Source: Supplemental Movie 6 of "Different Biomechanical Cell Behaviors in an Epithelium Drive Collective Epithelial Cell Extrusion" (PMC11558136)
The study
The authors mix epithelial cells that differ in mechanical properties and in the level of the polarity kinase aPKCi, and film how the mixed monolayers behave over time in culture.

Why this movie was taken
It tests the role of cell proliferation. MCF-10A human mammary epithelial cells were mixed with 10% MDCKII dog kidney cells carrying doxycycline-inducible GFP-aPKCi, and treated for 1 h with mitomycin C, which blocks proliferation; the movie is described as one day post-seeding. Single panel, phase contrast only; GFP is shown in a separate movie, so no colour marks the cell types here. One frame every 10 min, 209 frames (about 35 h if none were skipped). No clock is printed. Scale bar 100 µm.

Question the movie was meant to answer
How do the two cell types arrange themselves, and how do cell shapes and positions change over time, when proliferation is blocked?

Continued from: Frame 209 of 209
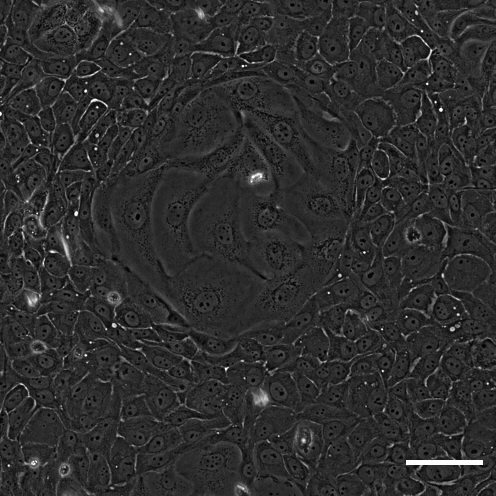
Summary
The sheet holds two epithelial populations in separate territories: granular MDCKII cells in islands, and clear MCF-10A-like cells around them. The companion GFP recording of this field confirms GFP-aPKCi in the main islands. Cohesion within the islands and tension along their borders probably keep them apart, while crawling and actomyosin contraction reshape them.

At 0 h the central island is a taut group of roughly 20 cells, about 190 µm across. In the first 4 h three of its cells divide, two of them small, strongly GFP-positive border cells; none is seen to divide later. MCF-10A-like cells cleave more than 30 times in the first 12.5 h, then only about seven times, last at about 26 h. The island's cells flatten, slide past one another and extend broad lamellae. By 34.7 h it measures about 330–340 µm across with no net gain in cells. Its area rises roughly 3.4-fold, from about 1,200 to about 4,000 µm² per cell. Borders advance and retract by tens of micrometres. The small upper island repeatedly rounds and flattens, also without scattering.

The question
The movie answers it partly. The cell types stay segregated, with islands enclosed by clear cells and little mixing (frames 1, 121, 187, 209). The central island changes from compact, polygonal cells to large, flat, overlapping ones, while neighbouring clear cells stretch along its edge. Cell positions within it shuffle throughout (frames 81–208). In the paper's untreated Movie 3, by contrast, an island goes from three or four cells to roughly 30 small ones by frame 209, inside a smooth border. So, with proliferation reduced, segregation persists but the island grows by cell spreading instead of cell number.

Sorting itself is not shown, because territories exist at frame 1. The block is partial and delayed, not complete. Granules alone do not identify every cell: narrow, clear-looking rim cells are GFP-positive, one clear cell with weak GFP lies apart above the island (frames 30–81), and the small flat granular group shows no clear GFP. GFP falls below display after about 25 h.

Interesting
1. MDCKII cells stop dividing within hours and enlarge greatly, while MCF-10A-like cells divide for longer and stay small. In the untreated movie, clear cells still divide often in frames 120–209 (at least ten cleavages in under half the area, against three here), so the drug probably contributes beyond crowding. Mitomycin may arrest the two types differently, leaving MDCKII cells growing without dividing. The size difference is clear; the cause is a guess. EdU, DNA content, cell volume and senescence markers would test it.

2. Neighbouring island cells form nested, aligned lamellae in the last hour (frames 204–209). These could be cryptic lamellipodia, which MDCK cells in a collective are known to make (PMC8784505). I am moderately confident of the alignment, but not of the layering. Confocal sections with membrane and Rac reporters, plus E-cadherin or α-catenin disruption, would test it. The extrusion at frames 195–199, where a small cell's nucleus vanishes and borders close on a point, fits neighbours sealing beneath it with lamellipodia and actomyosin (PMC7810754), though neither is labelled here.

3. Dead cells may be engulfed. The blebbing cell left of the central island becomes a sphere against a neighbour's nucleus (frames 7–20), then dwindles away by about frame 62, as if digested. A granular body right of the island persists among clear cells to frame 209, and another arrives abruptly at frame 86 near the lower edge and stays. Confidence is moderate for the first and low for the others. Membrane labelling, lysosomal dyes and caspase reporters would separate engulfment from debris resting on top.

